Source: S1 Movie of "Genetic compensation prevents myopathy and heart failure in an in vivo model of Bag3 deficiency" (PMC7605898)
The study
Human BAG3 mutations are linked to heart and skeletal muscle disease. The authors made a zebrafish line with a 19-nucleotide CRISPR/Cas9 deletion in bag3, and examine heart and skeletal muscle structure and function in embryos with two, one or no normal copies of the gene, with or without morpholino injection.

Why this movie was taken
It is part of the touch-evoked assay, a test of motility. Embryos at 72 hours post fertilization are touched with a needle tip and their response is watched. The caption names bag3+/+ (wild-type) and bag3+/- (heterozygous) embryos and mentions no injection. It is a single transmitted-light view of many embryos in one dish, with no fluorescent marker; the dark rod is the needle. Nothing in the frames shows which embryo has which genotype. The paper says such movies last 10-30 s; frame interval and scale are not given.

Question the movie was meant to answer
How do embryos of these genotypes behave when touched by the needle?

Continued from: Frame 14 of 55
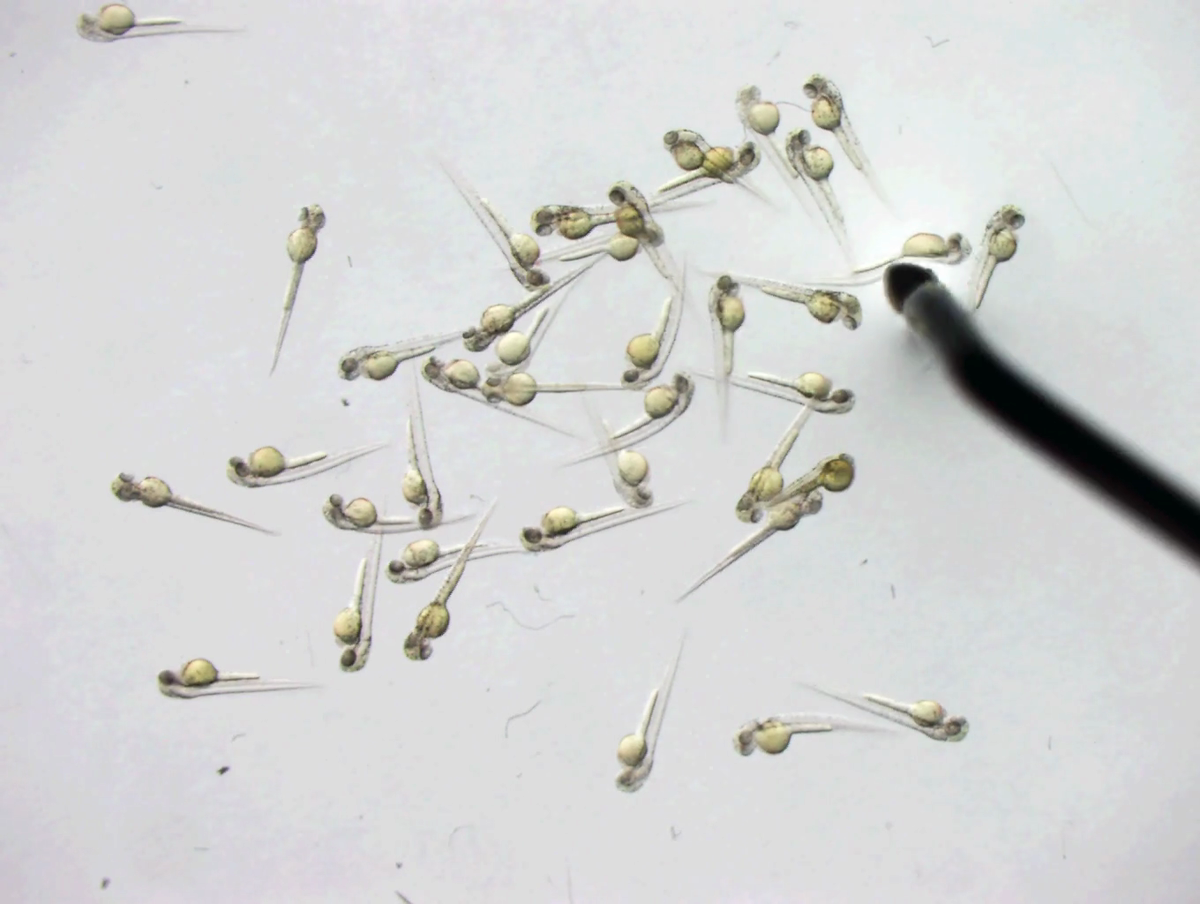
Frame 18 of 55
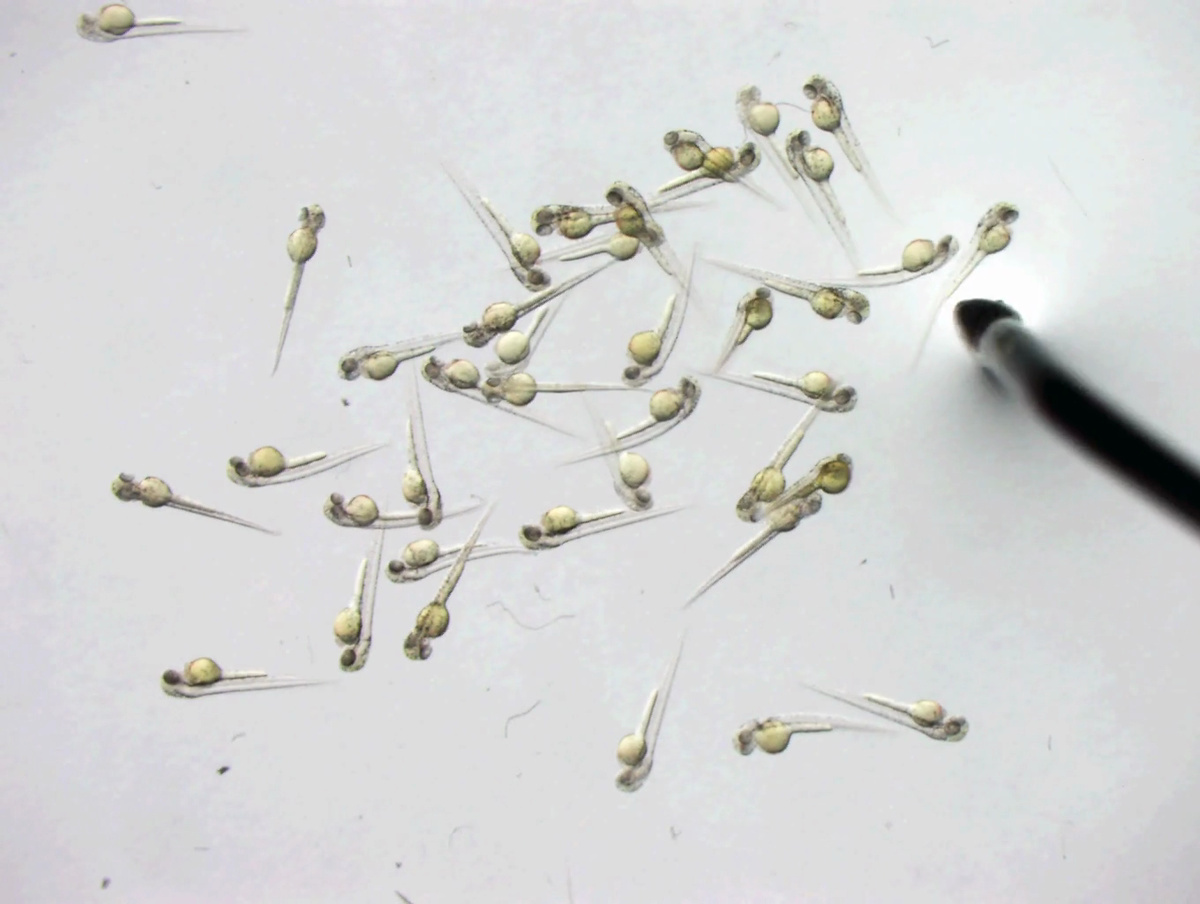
The embryo whose tail was approached has still not escaped. The needle tip stayed over its trunk and moved up to the edge of its yolk, then withdrew, leaving its head in nearly the same place with no C-bend. The yolk is round again and the trunk is in clear view, which supports the refraction reading and argues against injury. If the tip touched the skin, Rohon-Beard input probably stayed below the threshold for swimming, or the reflex was refractory or defective. Contact at the embryo's depth is unproven, so muscle weakness cannot be inferred.

The tip then reached the neighbouring embryo's tail. That embryo's body turns slightly and its tail reappears beside the tip, unblurred, so nudging or local flow is more likely than active swimming.

At the cluster edge, another embryo swings its head sideways over several frames with its trunk straight. This gradual turn suggests passive drift rather than a motor burst. The rest hold position, so no swimming wave has restarted.

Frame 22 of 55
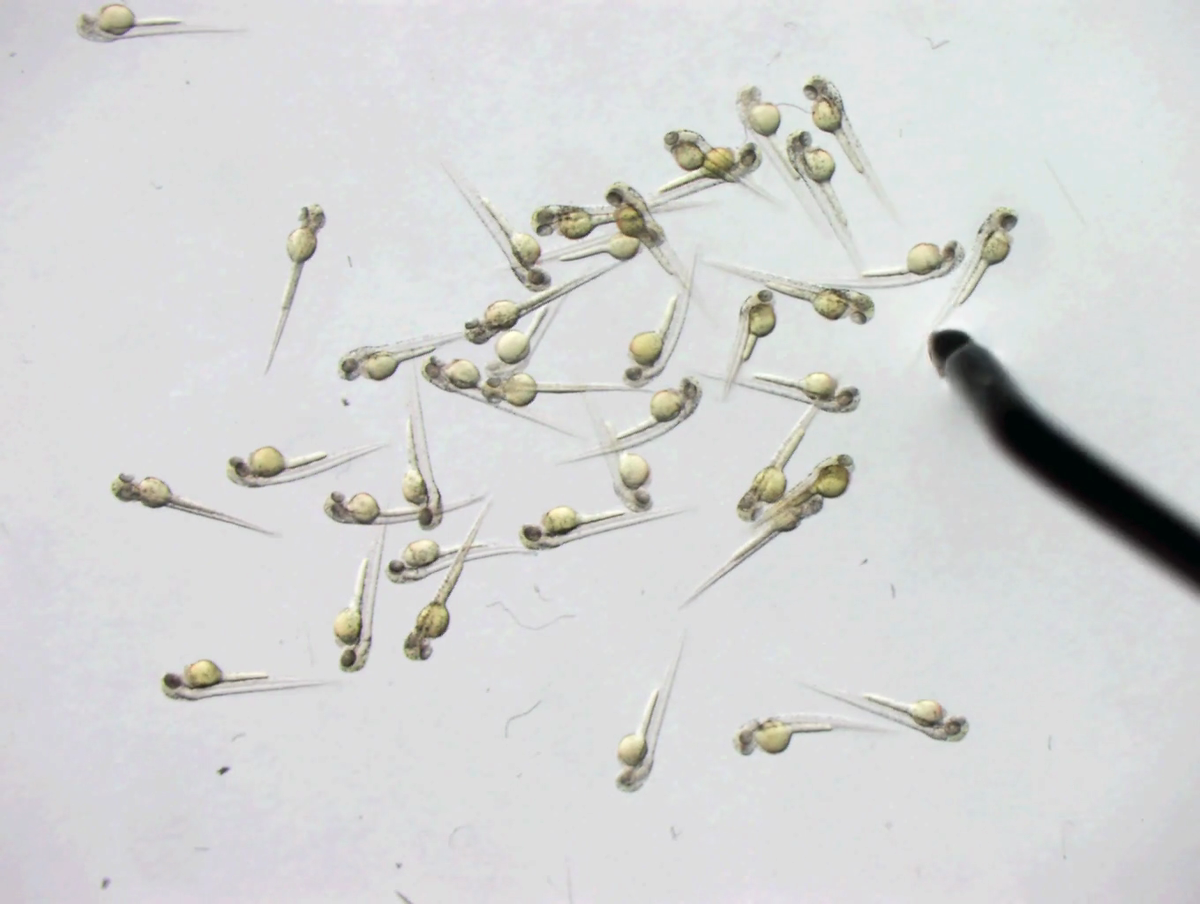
The embryo beside the needle remains at rest, with no C-bend or tail beats, even as the tip moves along its tail to the fine caudal end. Its head and yolk shift only a small fraction of a body length toward the tail, unblurred. A startle would bend the trunk and carry the body away, so this backward slip is more likely a drag from the needle or the water around it than muscle action. The tip overlies the tail in this view, but depth is unknown, so Rohon-Beard endings there may not have been pressed hard enough to recruit the swimming circuit.

A small embryo at the cluster edge also shifts and turns slightly, probably by drift, while the rest keep their places. The group thus stays quiet despite nearby needle movement, again suggesting that gentle flow alone is a weak trigger. This pause still says nothing about muscle strength or genotype.

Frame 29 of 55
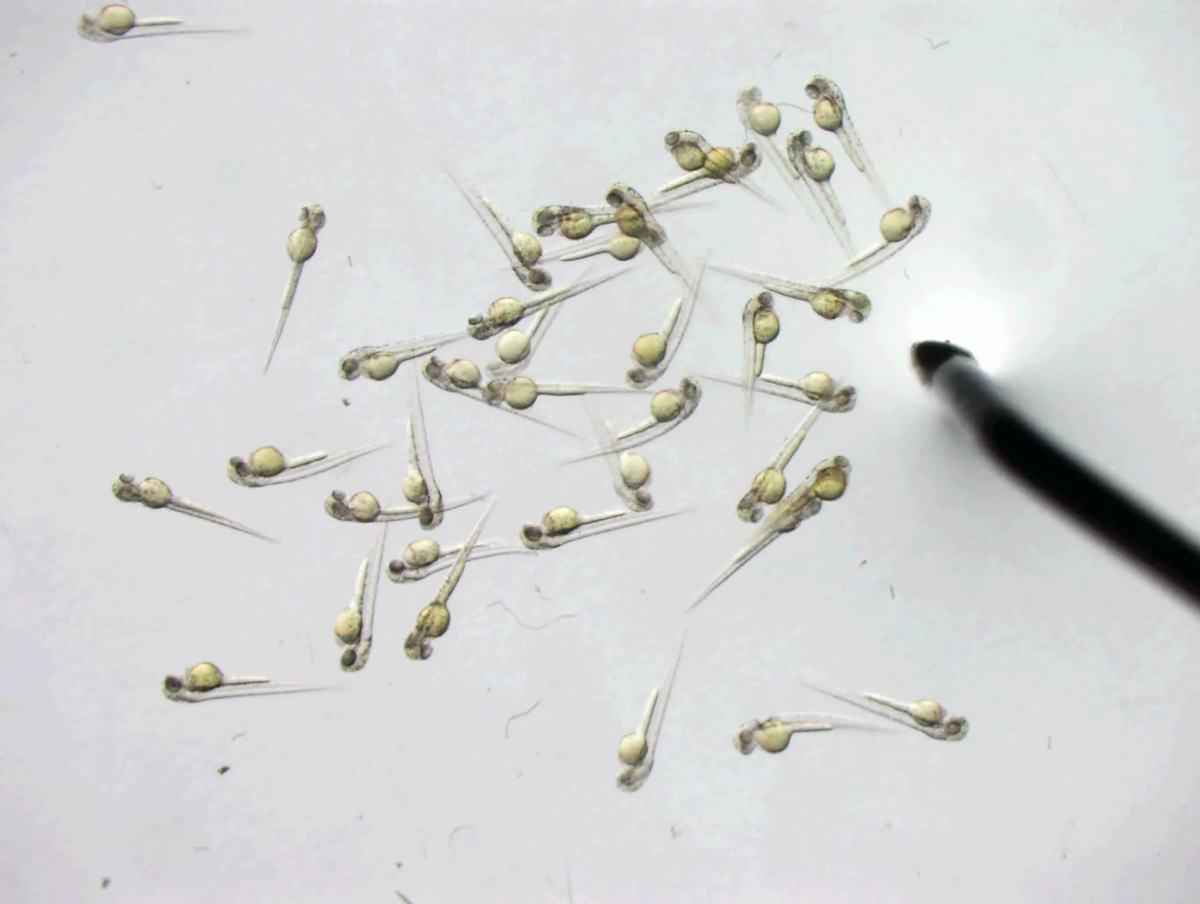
The embryo worked at its tail has now escaped, so its sensory-to-motor circuit and trunk muscle function. It lay straight while the tip pressed around its fine tail, then was sharply bent and blurred, displaced past the needle with its head swung from its original heading. Next it had left the field, with only a faint trace, probably its tail, at the edge. Rohon-Beard input has probably crossed threshold here, triggering a bend and then a propulsive swim of more than a body length within about one frame interval. Its earlier stillness therefore meant too weak a stimulus, not weak muscle.

The neighbour lying against it blurred too, then settled about a quarter body length away, rotated and not moved head first. The escaper's wake or body probably shoved it, though a brief twitch of its own is possible. A cluster-edge embryo turned slowly beforehand, consistent with drift. The others stayed at rest, so this escape started no swimming wave. Genotype remains unknown.

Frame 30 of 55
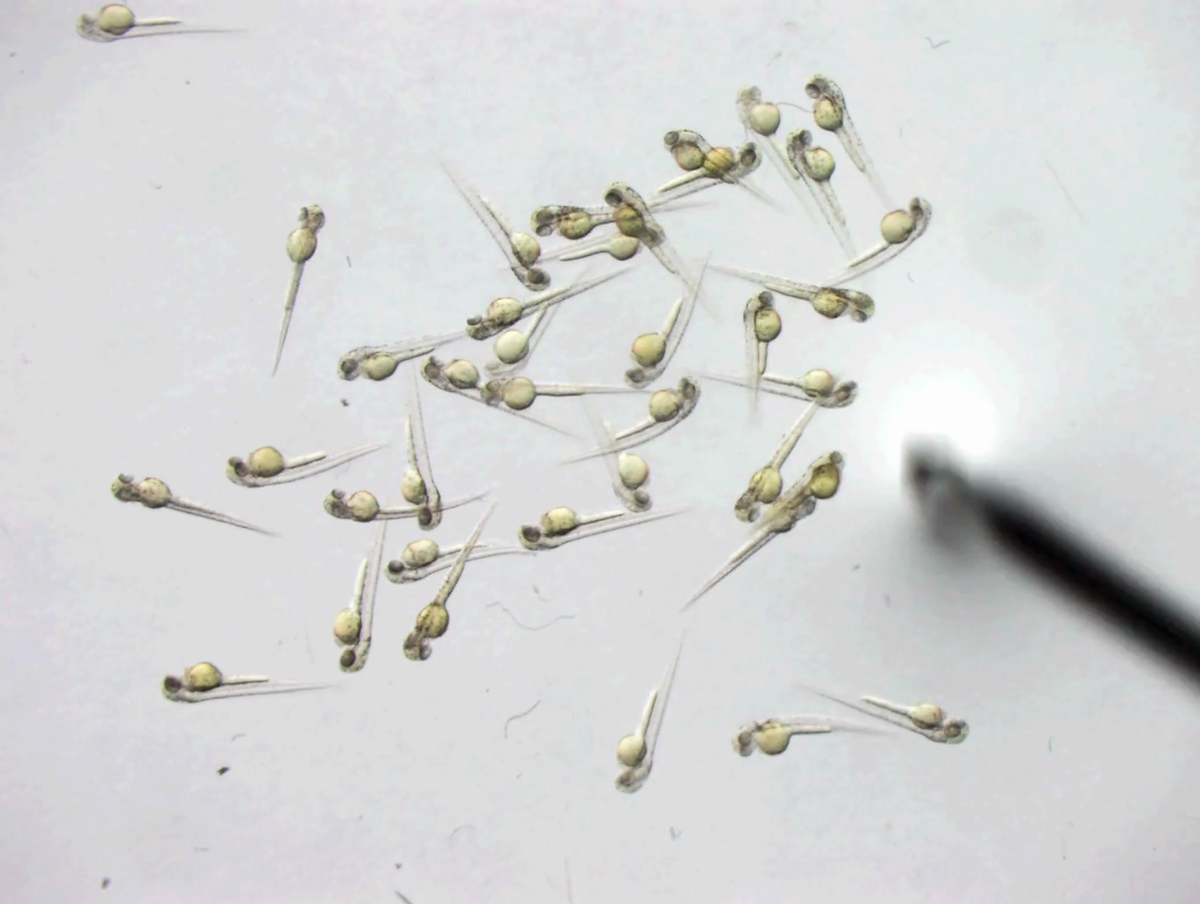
The embryos are back at rest after the escape: none shows a C-bend or tail beat, and no second swimmer has launched. The needle is now blurred over open water, probably because it is moving or being lifted, so it is not stimulating any touch circuit.

The embryo shoved during the escape has settled, moving only about a hundredth of a body length. A different group, the overlapping embryos at the cluster edge beside the needle's new position, keep straight trunks and slip a few hundredths of a body length away from it. Loose particles beside them drift to the same side, which favours passive carriage by needle-stirred water over muscle action. A lone embryo far from the needle swings its tail slightly around a fixed head, without blur; this is probably drift too, although a weak movement between frames cannot be excluded.

The quiet of those left behind says nothing about muscle strength, because none was clearly touched.

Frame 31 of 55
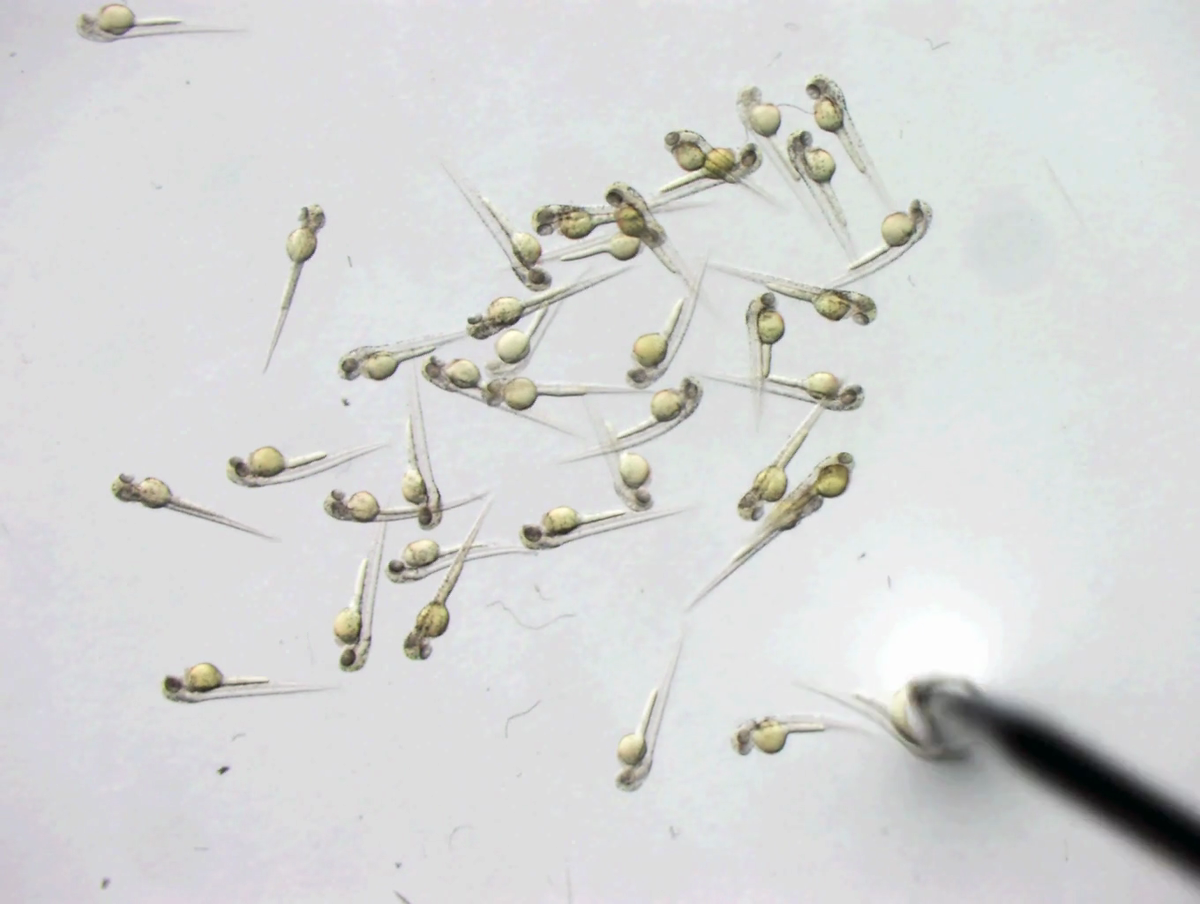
The isolated embryo now under the needle has not escaped, although its head is being approached, where trigeminal endings would sense touch. Its head and yolk appear wrapped into a curve around the tip, which could be mistaken for a C-bend. But its fine tail keeps its position and angle without blur, whereas a startle contraction would be expected to sweep the tail too. Refraction at the dimpled water surface therefore probably explains most of the distortion, perhaps with some pressing by the needle. Contact is unproven, and a response could still follow.

The embryos at the cluster edge nearest the needle's former position, including the overlapping pair, shift slightly back toward that side with straight trunks. This shared reversal supports passive carriage by stirred water. The lone distant embryo's tail also swings back to its earlier angle around a fixed head, unblurred. A reversal in step with the needle's move fits rocking by stirred water, though a weak tail movement of its own cannot be excluded. The rest remain quiet, so no muscle difference can be inferred.

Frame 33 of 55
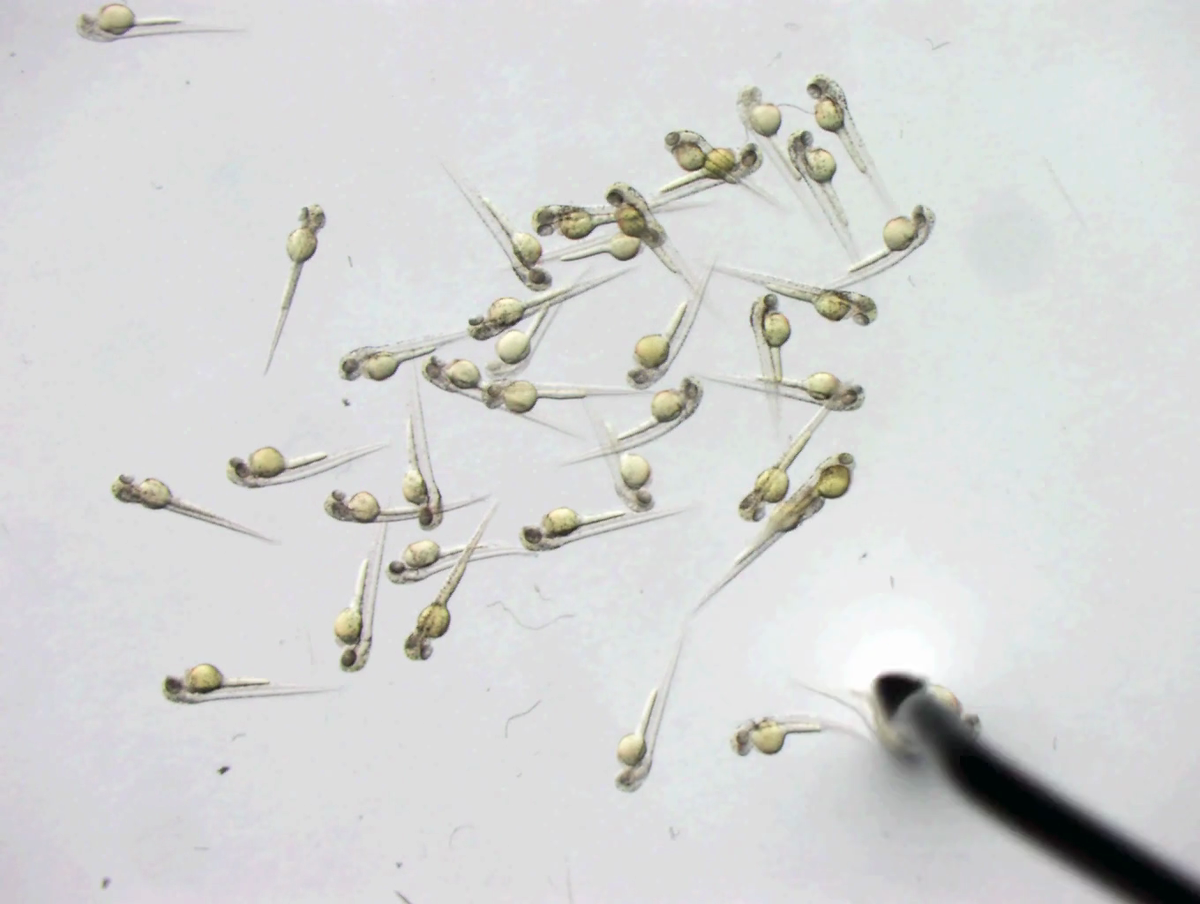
The embryo under the needle still has not escaped, and its apparent curl was not a startle bend. As the tip moves from the head and yolk region back over the trunk, the yolk first seems stretched into a ring around it. Yolk and head then reappear compact on the other side of the shaft, while the fine tail end keeps its place and angle without blur. Trunk muscle producing a C-bend would have swept the tail and displaced the body, so this strongly supports refraction at the dimpled surface.

The stimulus has now shifted from skin generally served by trigeminal endings to Rohon-Beard territory. If the tip is pressing, neither input has yet recruited the swimming circuit, but contact remains unproven.

The neighbour whose tail lies near the tip also keeps its head still. At the cluster edge, a small embryo shifts and turns slightly without blur, probably by drift. The quiet group therefore gives no evidence of weak muscle.

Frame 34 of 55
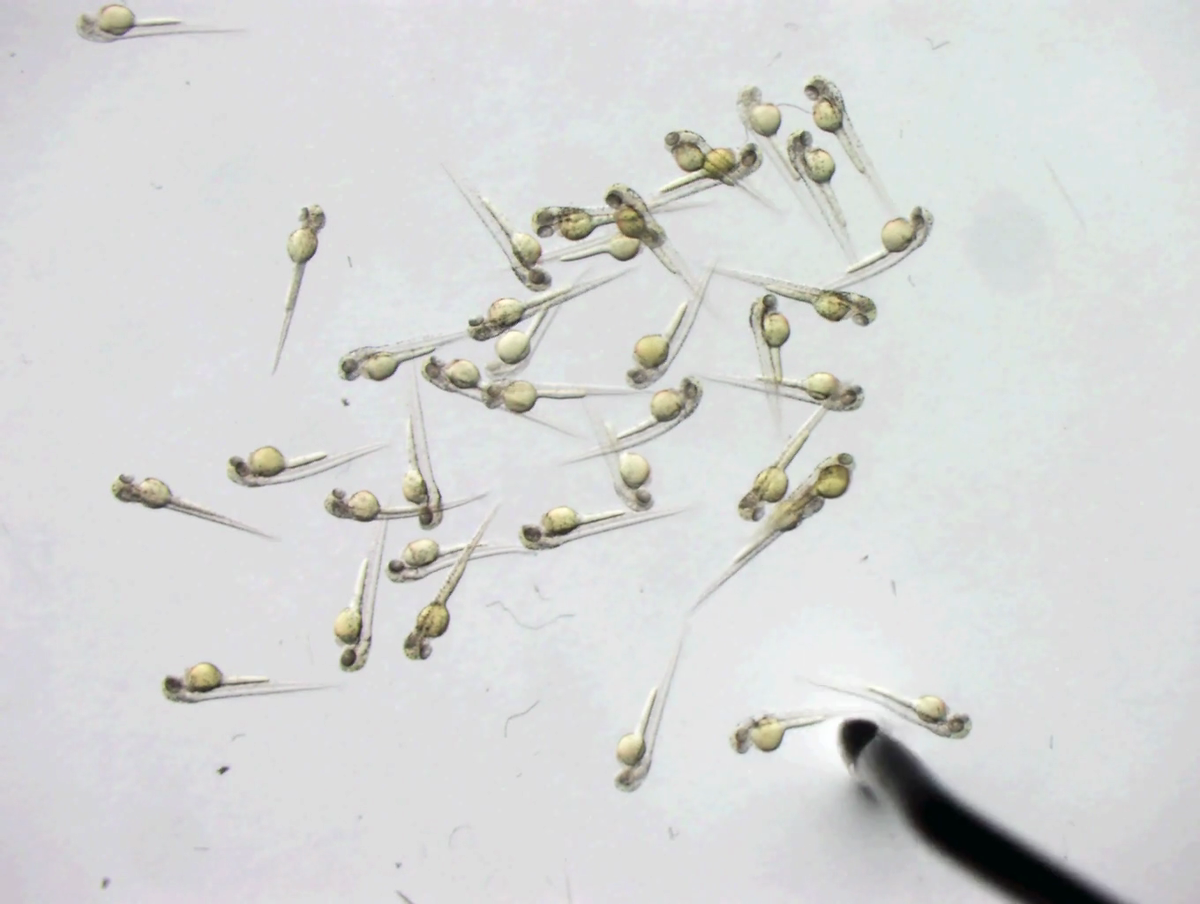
The embryo that was under the needle is unharmed and still at rest. With the tip drawn aside, its whole body is visible: round yolk, straight trunk and sharp fine tail, with the head and tail end almost where they were. Muscle that had just fired a C-bend would have left it displaced or turned, so this confirms that the earlier ring shape was refraction. If the tip did touch the skin over its head or trunk, neither input recruited the swimming circuit, but contact was never proven.

The needle tip has now reached the end of the neighbour's tail. That tail slants toward the other embryo instead of curving away, while its head and yolk hold their place without blur. Nudging or refraction at the dimpled surface is more likely than a twitch, and an escape could still follow as Rohon-Beard endings are approached.

The lone distant embryo's tail swings out again, to about the angle it had reached and left four frames earlier, as the needle is repositioned. These reversible swings fit rocking by stirred water better than a motor burst. The rest stay quiet, so muscle function remains untested here.

